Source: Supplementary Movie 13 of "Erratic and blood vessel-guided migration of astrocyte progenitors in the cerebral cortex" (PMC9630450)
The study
The authors label cells arising from the ventricular zone of the mouse cerebral cortex and film them in brain slices and in living embryos, to learn how astrocyte progenitors move and settle in the cortex.

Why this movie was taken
It is one of the in vivo two-photon recordings made to check cell behaviour in the intact brain rather than in slices. Flt1-DsRed embryos (DsRed in blood vessel endothelial cells, evidently the magenta here) were electroporated in utero at E15 with the rDIO plasmids, which give GFP (green) in astrocyte-lineage cells and are designed to exclude neurons. Imaging was two days later (about E17) through a cranial window, with the embryo still connected to the anaesthetised dam. Upper panel: xy view; lower panel: xz view, apparently of the same volume. The direction of the brain surface is not labelled. One stack per minute; clock in h:mm, 0:00 to 3:41. No scale bar in the frames.

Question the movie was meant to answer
How do the cell bodies and processes of GFP-labelled cells behave over time in the intact embryonic brain?

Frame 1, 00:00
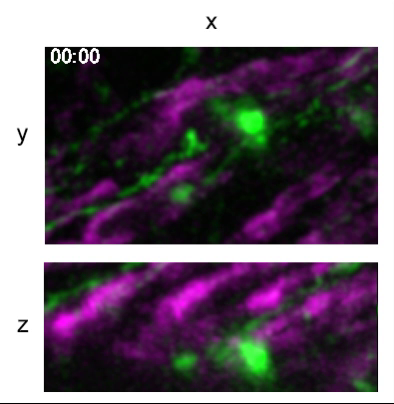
This is the wall of the mouse cerebral cortex at about E17, when progenitors in the ventricular zone are turning from making neurons to making glia. Radial glia send long fibres toward the brain surface, and their glial progeny leave the ventricular zone, move into the cortex and later settle as astrocytes. A growing vascular network shares this space; oligodendrocyte precursors are known to use vessels as scaffolds for migration (PMC11481185), so vessels are plausible tracks or anchors here too. GFP marks the astrocyte lineage and can also fill radial glia, while DsRed marks the endothelium. With the circulation from the dam intact, the recording asks whether these cells travel, pause or turn, and how their processes behave.

At the start, one strongly GFP-positive cell has a compact, rounded soma with a small bulge. A dimmer, smaller rounded profile, probably a second cell body, lies beside a vessel. A thin GFP strand runs between the two, and in the xz view a fibre in roughly the same line passes just above the bright soma, so the strand need not belong to that cell; it could be the smaller body's leading process or a radial fibre. Both bodies lie near DsRed-positive vessels, although the xz view puts the bright soma at the edge of the vessel-rich zone, so contact is not established. Nearby, a GFP-filled process runs roughly parallel to the vessels and ends in a forked tip, perhaps an exploratory leading end. Thin, beaded fibres are probably radial glial. One frame cannot reveal movement or its direction.

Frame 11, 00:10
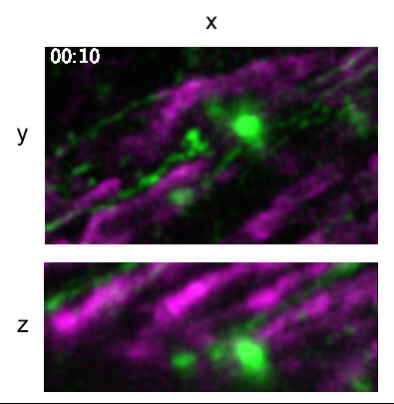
The bright GFP-positive cell has begun a slow, small displacement while its surroundings mostly hold still. Its soma shifts by roughly a fifth of its own width, on the side facing the dimmer profile. Neighbouring vessels show no matching shift, so tissue drift alone is an unlikely explanation, although a displacement this small needs later frames to confirm it. The movement is gradual, with no abrupt jump of the soma, and the small bulge on its far side becomes less distinct, perhaps as cytoplasm is drawn back into the cell body. A short process persists on the side of the soma facing the vessel, possibly serving as an adhesive or exploratory contact.

The dimmer profile stays rounded and nearly stationary. The strand on the side toward the bright soma persists, as a resting cell's leading process or a guide fibre would, and neither cell shows signs of division.

The forked process keeps its place beside the vessel. Its short branches look slightly more knobbed, but the tip does not advance, so this is at most local remodelling of a probably anchored or pausing process.

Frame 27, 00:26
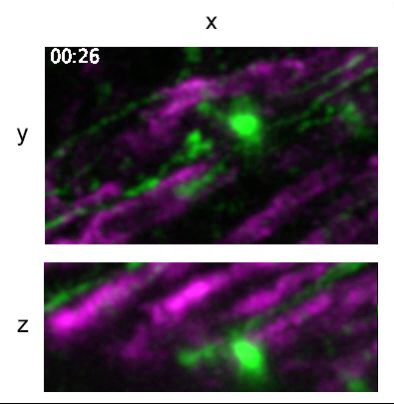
The small, dim GFP-positive body beside the vessel ends its rest by throwing its front forward. It stays rounded until about 00:21, then doubles in length within about four minutes, drawing out along the vessel and along the strand that already lay on that side, while its rear barely moves. Extension of the front before the rear follows is how a migrating cell begins a step, so this is probably a small cell pushing cytoplasm into its leading process. A mobile swelling in a process of the bright cell would look similar. The nearly continuous GFP bridge to the bright soma in xz does not decide it, because the bright cell's own side process projects into the same place there.

The bright cell is reshaping its processes more than moving its body. Its soma holds nearly the same place, so the displacement noted earlier has not become sustained travel. A short process on its vessel-facing side becomes thinner and longer, and its knobbed tip ends closer to the DsRed-positive endothelium. Probably actin-driven protrusion is probing the surroundings, though touching the vessel is not established.

The forked tip flexes its short branches without advancing, which fits continued local exploration.

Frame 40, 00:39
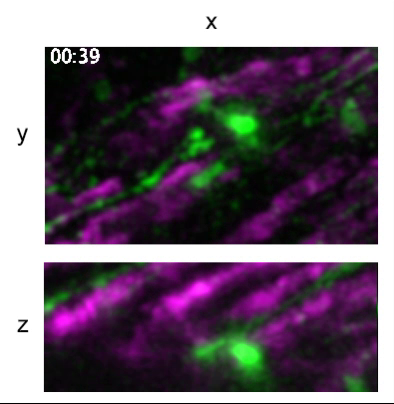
The small GFP-positive body beside the vessel is completing a step: its rear catches up with the front it extended minutes ago. The rear holds until about 00:34, then is pulled forward by roughly the body's own width by about 00:40, while the front keeps its new place and the GFP inside becomes more concentrated. The xz view shows the same advance, and the adjacent endothelium stays put, so this is movement along the vessel, not tissue drift. Front extension followed by quick rear retraction is the two-stroke pattern of a saltatory migrating cell, with actomyosin contraction the probable motor at the rear. A thin GFP strand ahead of the body, clearest at 00:37, is probably its leading process passing the bright soma. A link to that soma, and thus a retracting process of the bright cell, is not excluded.

The bright soma barely moves and becomes slightly flatter. Its process toward the other vessel persists with a broader base, consistent with anchorage there, though contact is unproven.

The forked tip keeps its position and only reshapes its knobs, so it has explored for 39 minutes without advancing.

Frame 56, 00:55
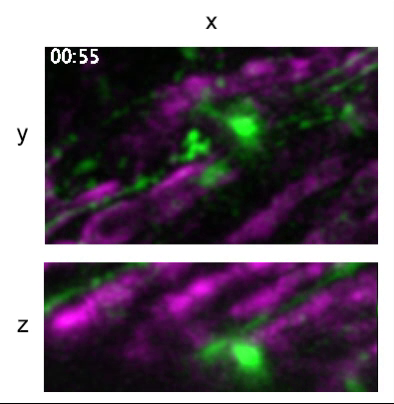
The small GFP-positive body beside the vessel has changed from a quick step to a slow creep, while the bright cell stays put. Over 16 minutes its rear moves forward by a bit under half its width and its front hardly at all, so the body becomes shorter and broader in both views. Gathering up after a step is what a migrating cell does before it extends again, though a contractile process of the bright cell is not excluded.

The bright soma shifts only slightly, and its process toward the opposite vessel persists; at 00:50 it appears as a thin, straight strand ending at the endothelium. That durability suggests an anchor or a stable sensing arm, though overlap in depth could mimic contact.

The forked process holds its tip in place, with its knobs more tightly clustered and the bright area of the ending clearly larger, while its shaft thins and a swelling slips back, away from the tip. Cytoplasm is probably being redistributed along it, leaving only a fine, intermittently visible link to the tip, without productive advance; focus may add to the change.

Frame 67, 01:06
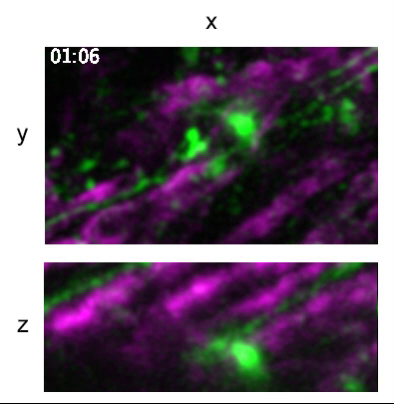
The small GFP-positive body keeps creeping forward along the vessel, covering a bit under half its own width in these 11 minutes, while the bright cell pauses. It neither shrinks nor fades overall; brief dimming at single time points recovers, so its cytoplasm is not draining away. Keeping its size and brightness while it changes place is what a separate small cell would do, and the xz view shows it rising as it nears the bright soma. A swelling carried along a process of that soma remains possible.

The bright soma shifts by only a small fraction of its width. Its arm toward the other vessel looks faint at 01:06, but flickers at about the same average strength as before, so it is probably still in place.

A faint DsRed-positive strand emerges beside the soma from about 01:04. A slight depth shift could reveal it, so vessel growth cannot be inferred.

The forked tip draws its knobs into a denser, brighter cluster by about 01:00, then holds that form without advancing. This fits consolidation of short branches in a still-stationary ending.

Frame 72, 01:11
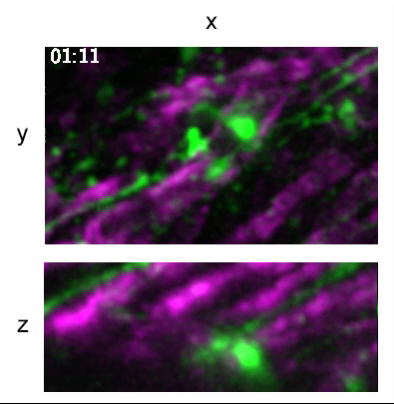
Little changes in these five minutes. The bright GFP-positive soma stays within a small fraction of its width, and its processes make no net advance. The small body beside the vessel creeps forward by only about a tenth of its width and keeps its size and brightness apart from flicker, with a distinct matching knob in the xz view close to the bright soma. That constancy fits a small cell between steps, although a swelling in a process of the bright cell would look the same.

Two fine DsRed-positive lines flank the bright soma, clear by 01:08, faint at 01:09 and clear again at 01:11. Endothelium would not grow and vanish that fast, so they are more likely existing vessel walls moving in and out of focus. They place the soma close to or over a vessel, but do not prove adhesion.

The forked ending keeps its compact form and position, while GFP along its shaft fluctuates without a consistent direction.

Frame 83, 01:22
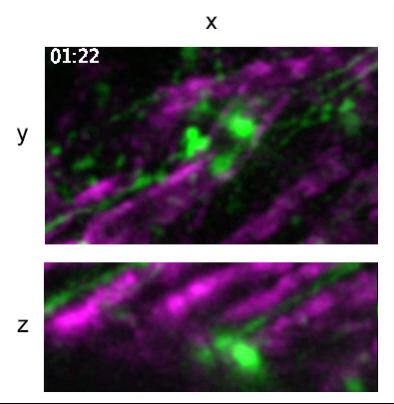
The small GFP-positive body keeps creeping forward beside its vessel, by roughly a third of its width in 11 minutes, and is becoming broader as it nears the bright soma. Its brightness flickers but shows no lasting change, so what is moving is a body of constant content, which favours a small cell over a process being emptied. In the xz view it sits higher and tight against the bright soma. The vessel alongside keeps its position, so the movement is real. No nucleus is resolved, and a swelling travelling in a process of the bright cell remains possible.

The bright soma is still pausing, and its arm toward the opposite vessel is faint but continuous at several time points. Long pauses with a maintained arm fit a cell that is sensing or anchored rather than travelling.

The forked ending stays compact and in place, its knobs still merged, so the gathering seen around 01:00 has lasted at least twenty minutes. The swelling on its shaft becomes less prominent.

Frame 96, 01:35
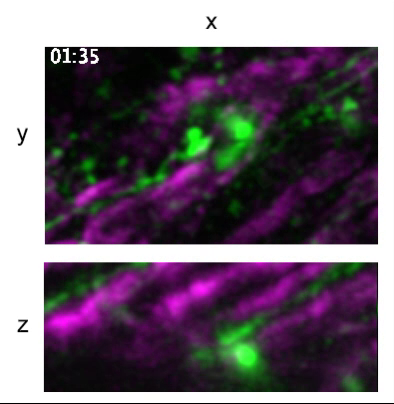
The small GFP-positive body starts another step: it extends a new front past the bright soma while its rear keeps following. From about 01:26 the front lengthens along the soma's flank, forming a thick, smooth, elongated body by 01:31, and over the interval the rear also advances by a bit under half the body's width. The xz view shows the former knob drawn into a bar that lies along the GFP-positive fibre, parallel to the vessels, with a darker gap partly separating it from the soma. Elongating along a fibre and past a neighbour is what a separate cell moving on a guide or behind its own leading process would do. A thick process swelling with cytoplasm is now the weaker reading, though no nucleus is resolved to decide.

The bright soma stays parked and becomes slightly rounder, while its faint arm toward the opposite vessel strengthens somewhat from about 01:30, so probing there continues.

The forked ending keeps its place, but its link to the shaft becomes more continuous from about 01:28, probably through cytoplasmic refilling or a slight focus change.

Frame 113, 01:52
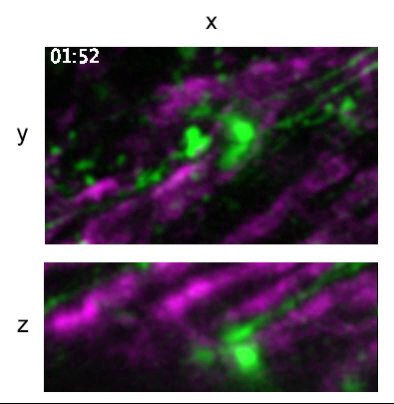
The small GFP-positive body slides past the parked soma rather than stopping beside it. Between 01:35 and 01:52 its brightest part moves forward by more than half its width and its rear follows by about a third, so cytoplasm is flowing into the part extended earlier. In the xz view it rises onto the soma's flank as a shorter, thicker bar, and the fibre ahead of it, parallel to the vessels, brightens slightly. It lies so close that the gap largely fills in, which is expected when two bodies pass within the blur of the optics; a swollen leading process of the bright cell is not formally excluded.

The bright soma barely moves. Its arched arm toward the opposite vessel, present before, is strongest until about 01:46, linking the soma to a small patch beside the DsRed-positive endothelium. By 01:52 the link is fading while the patch remains, so the arm may have thinned behind a persistent ending. This fits repeated probing near a vessel, though contact is unproven.

The forked ending stays compact without advancing, while its shaft becomes patchier; focus may contribute.

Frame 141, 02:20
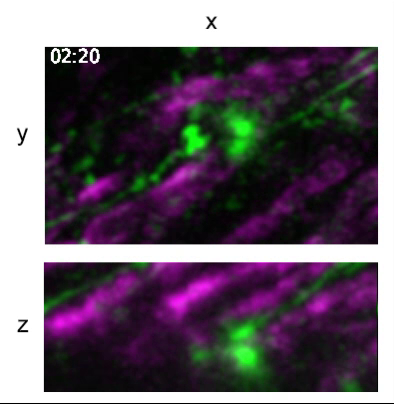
The small GFP-positive body has slowed to less than half its earlier pace, while the bright cell is still parked after more than two hours. Its brightest part hardly moves and its rear creeps forward by about 0.4 of its width in 28 minutes, so the stretched body gradually becomes a short, rounded one pressed against the soma. In the xz view the slanted bar contracts to a knob in the same place. This resembles the gathering-up after an earlier step, with the rear drawn in, probably by actomyosin, while the front waits; contact with the parked cell might also be holding it back. The paired look is not evidence of division, because the two parts were distinct long before. The fibre leading from it dims for a while and is not lost.

Diffuse GFP reappears on the soma's vessel-facing side from about 02:06, arching toward the fading patch, so this side probably keeps probing.

The forked ending stays anchored. Its link to the shaft becomes clearly continuous from about 02:11, while the shaft swellings shift without consistent direction, favouring one persistent process whose cytoplasm is redistributed.

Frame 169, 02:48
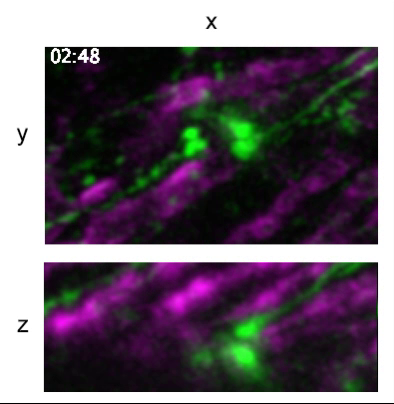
The small GFP-positive body is still creeping slowly past the parked soma and is beginning to line up again with the fibre ahead. Its rear advances by about half its width in 28 minutes, again without much movement of its brightest part until about 02:39; by 02:48 the body lies slightly further along the soma's flank. In both views a GFP-positive link to the fibre becomes clearer, and in xz the knob brightens and tapers into the fibre. Cytoplasm is probably moving into the base of a leading process, as in migrating cortical neurons, where a swelling forms ahead of the nucleus before the nucleus follows (PMC4682034). A small cell aligned on a radial fibre could look the same, and the bright soma has not followed, which weakens the idea that this is its own process.

The soma's other side keeps a broad, arched arm toward the opposite vessel throughout, tapering more clearly by 02:48, so probing there is sustained, though contact remains unproven.

The forked ending stays anchored as its knobs begin to separate. Its shaft, continuous until about 02:43, becomes beaded again, so redistribution of cytoplasm along it is probably reversible.

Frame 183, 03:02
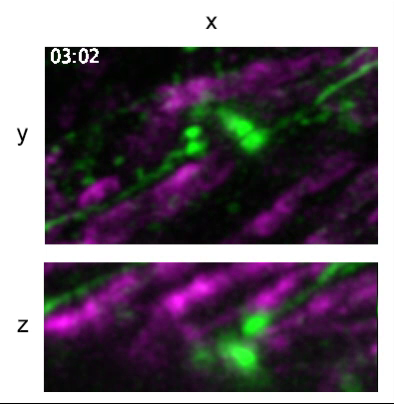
The small GFP-positive body speeds up again, advancing along the fibre that runs parallel to the vessels. It barely moves until about 02:53, then by 03:02 shifts by roughly half its own width, becoming rounder, while the soma and vessels hold their places. The dark seam between the two bodies sharpens, and in xz it deepens into a gap. This raises the likelihood of a separate small cell climbing a radial fibre or following its own leading process, perhaps with its cell body pulled forward by microtubule motors and actomyosin. A swelling sliding up a leading process of the same cell would look similar, because a thin GFP bridge could go undetected and no nucleus is resolved.

The bright soma becomes narrower and draws out toward its arm and the opposite vessel, and the detached-looking patch there persists, so this side keeps its shape without pulling the cell.

The forked ending stays anchored as its two knobs become smaller and more distinct. Its shaft becomes continuous again from about 02:57, supporting reversible redistribution of cytoplasm, though focus may contribute.

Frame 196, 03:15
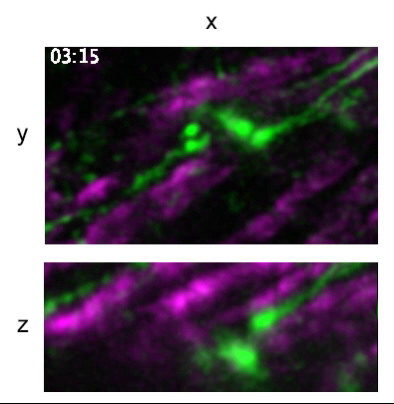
The small GFP-positive body beside the parked soma keeps advancing along its fibre and now looks like a cell body or swelling feeding a leading process. It moves gradually by a bit under half its width, tapering from round to teardrop-shaped, while the soma and endothelium hold their places. The fibre ahead fills in from about 03:08 and is thick and nearly continuous by 03:15, in both views. The steady advance since 02:53, together with a wider gap in xz, strengthens the case for a separate migrating cell, probably pulled forward by motors acting on its microtubules and actomyosin. Only faint GFP spans the gap, so a swelling moving up a process of the same cell is still possible.

The soma's opposite arm sharpens toward the other vessel around 03:11–03:13, then fades at its end by 03:15, consistent with repeated probing or a focus change.

The forked ending stays anchored; its lower knob draws out a short, curved side branch, so local exploration continues.

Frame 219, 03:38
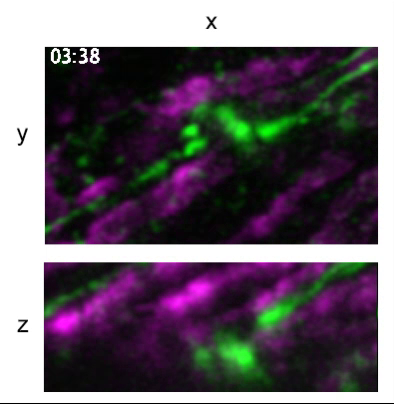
The small GFP-positive body is still moving away from the parked soma along its fibre, and now looks more like a separate, elongated migrating cell. It stays compact until about 03:19, stretches along the fibre by 03:23, and by 03:38 has advanced about half its width while endothelium and soma hold their places. The dark gap behind it deepens steadily, plain in xy from about 03:21 and wider in xz by the end. The spindle shape tapering into a leading process fits radial-fibre-guided or bipolar migration, though a process too fine to see could still join the two.

The soma keeps probing the opposite vessel: its arm arches there as a continuous strand at 03:26, then gathers into a knob beside the endothelium by 03:34, matched by a clearer knob in xz. Contact remains unproven, and the arm does not pull the soma along.

The forked ending has withdrawn the thin side branch seen at 03:15 by about 03:23, so that extension was transient exploration from a still-anchored tip. Its lower knob stays stretched toward the same side, so some of the branch's cytoplasm may have been taken back into it.

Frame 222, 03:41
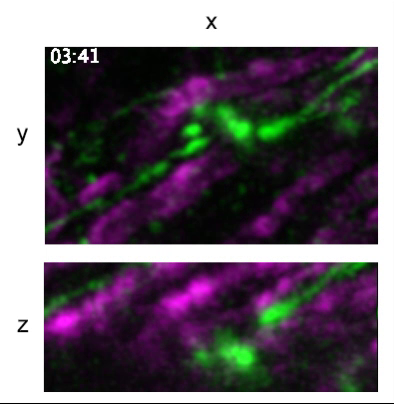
The system barely changes over these last three minutes, as expected if the small GFP-positive body keeps its slow pace. It stays spindle-shaped and tapered into its fibre, shifting no more than the flicker between neighbouring stacks, and the gap to the parked soma stays open in both views. That supports a separate migrating cell without excluding a very fine link. The soma keeps its arched arm and the knob beside the endothelium, so that arm has lasted several minutes, still without proven contact.

The forked ending remains anchored; its shaft swelling divides into two beads by 03:41, in line with the earlier back-and-forth of cytoplasm. A thin GFP-positive fibre meeting the upper vessel becomes continuous, but it was already faintly present, so a focus change is likelier than growth.

Over the whole recording, processes remodel within minutes and the bright soma stays nearly parked. Only the small body makes sustained progress: after about 20 minutes of rest it moves in one direction until the end, covering about five times its starting length, quickly at about 00:21–00:40 and slowly at about 01:52–02:48. Three hours and forty minutes cannot show whether the parked cell is settling or pausing.

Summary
Late in cortical neurogenesis, progenitors of the ventricular zone release glial progeny that move out through radial fibres and growing vessels. Glial progenitors are known to migrate along radial glial processes (PMC9513187). Locomoting cortical neurons extend a leading process, form a swelling ahead of the nucleus and then bring the nucleus forward (PMC4682034); glial progenitors may do something similar.

One small GFP-positive body travels past another that stays parked. At 00:00 it rests, rounded, beside a vessel behind the bright soma, with a thin strand already on the side it will move toward. From about 00:21 it extends its front, and at about 00:34–00:40 its rear catches up: one clear step of about its own length. It then creeps steadily, stretches past the bright soma from about 01:26, slows to about half pace at 01:52–02:48, speeds up again and by 03:41 is a spindle beyond the soma. In all it covers about five times its starting length in the plane of view, plus a shift in depth. Front-then-rear movement fits protrusion followed by actomyosin contraction, though neither is reported here.

The bright cell moves about half its width, much of it in the first 20 minutes, while it maintains and reshapes an arm toward the opposite vessel. The forked ending stays in place: its knobs gather into a compact, brighter mass by about 01:10, stay merged until about 02:20, then separate into two.

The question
The movie answers it partly. Two GFP-positive bodies behave differently in the same tissue: one travels steadily in direction but unevenly in speed, passing the other, which stays parked. The traveller shows no lasting reversal. Processes remodel within minutes: the parked cell's arm strengthens and fades (about 01:30–01:54) and strengthens again by the end, and the forked ending puts out and withdraws a side branch (03:15–03:23).

Migration roughly parallel to vessels is clear, but so is a parallel GFP-positive fibre, so vessel guidance is not shown. The traveller also rises in the xz view. Signal fades toward the bottom of that view, and a companion in vivo recording with the same layout has the brain surface at the top, so it is probably moving toward the surface, though this movie does not label it. With so few cells and no scale bar, typical speed remains unknown.

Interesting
1. The travelling cell is slowest, apart from its initial rest, while pressed against the parked soma (about 01:52–02:48), then speeds up as it leaves. Contact between progenitors might delay migration. Confidence is low: it was also at rest for the first 20 minutes away from that soma, and it kept its pace for the first 25 minutes after reaching it, so pausing may be intrinsic. Compare speeds before, during and after many encounters, using different colours for neighbouring cells.

2. The travelling cell ends as a spindle tapering into a fibre, visible in xz from the start along the line it later follows. The fibre could be its own leading process or a radial glial guide, and the shape would also fit a neuron that escaped the exclusion design. Confidence in migration is high, in identity low. Sparse membrane and nuclear labels, then staining for astrocyte-lineage and neuronal markers, would decide.

3. The parked cell directs its arm toward one vessel for most of the recording, and by 03:41 its soma is drawn out that way. This could be an early perivascular attachment. Confidence is low to moderate, since contact is unproven. Higher-resolution imaging with a vessel-lumen dye, electron microscopy of the same cell, and disruption of adhesion would test it.

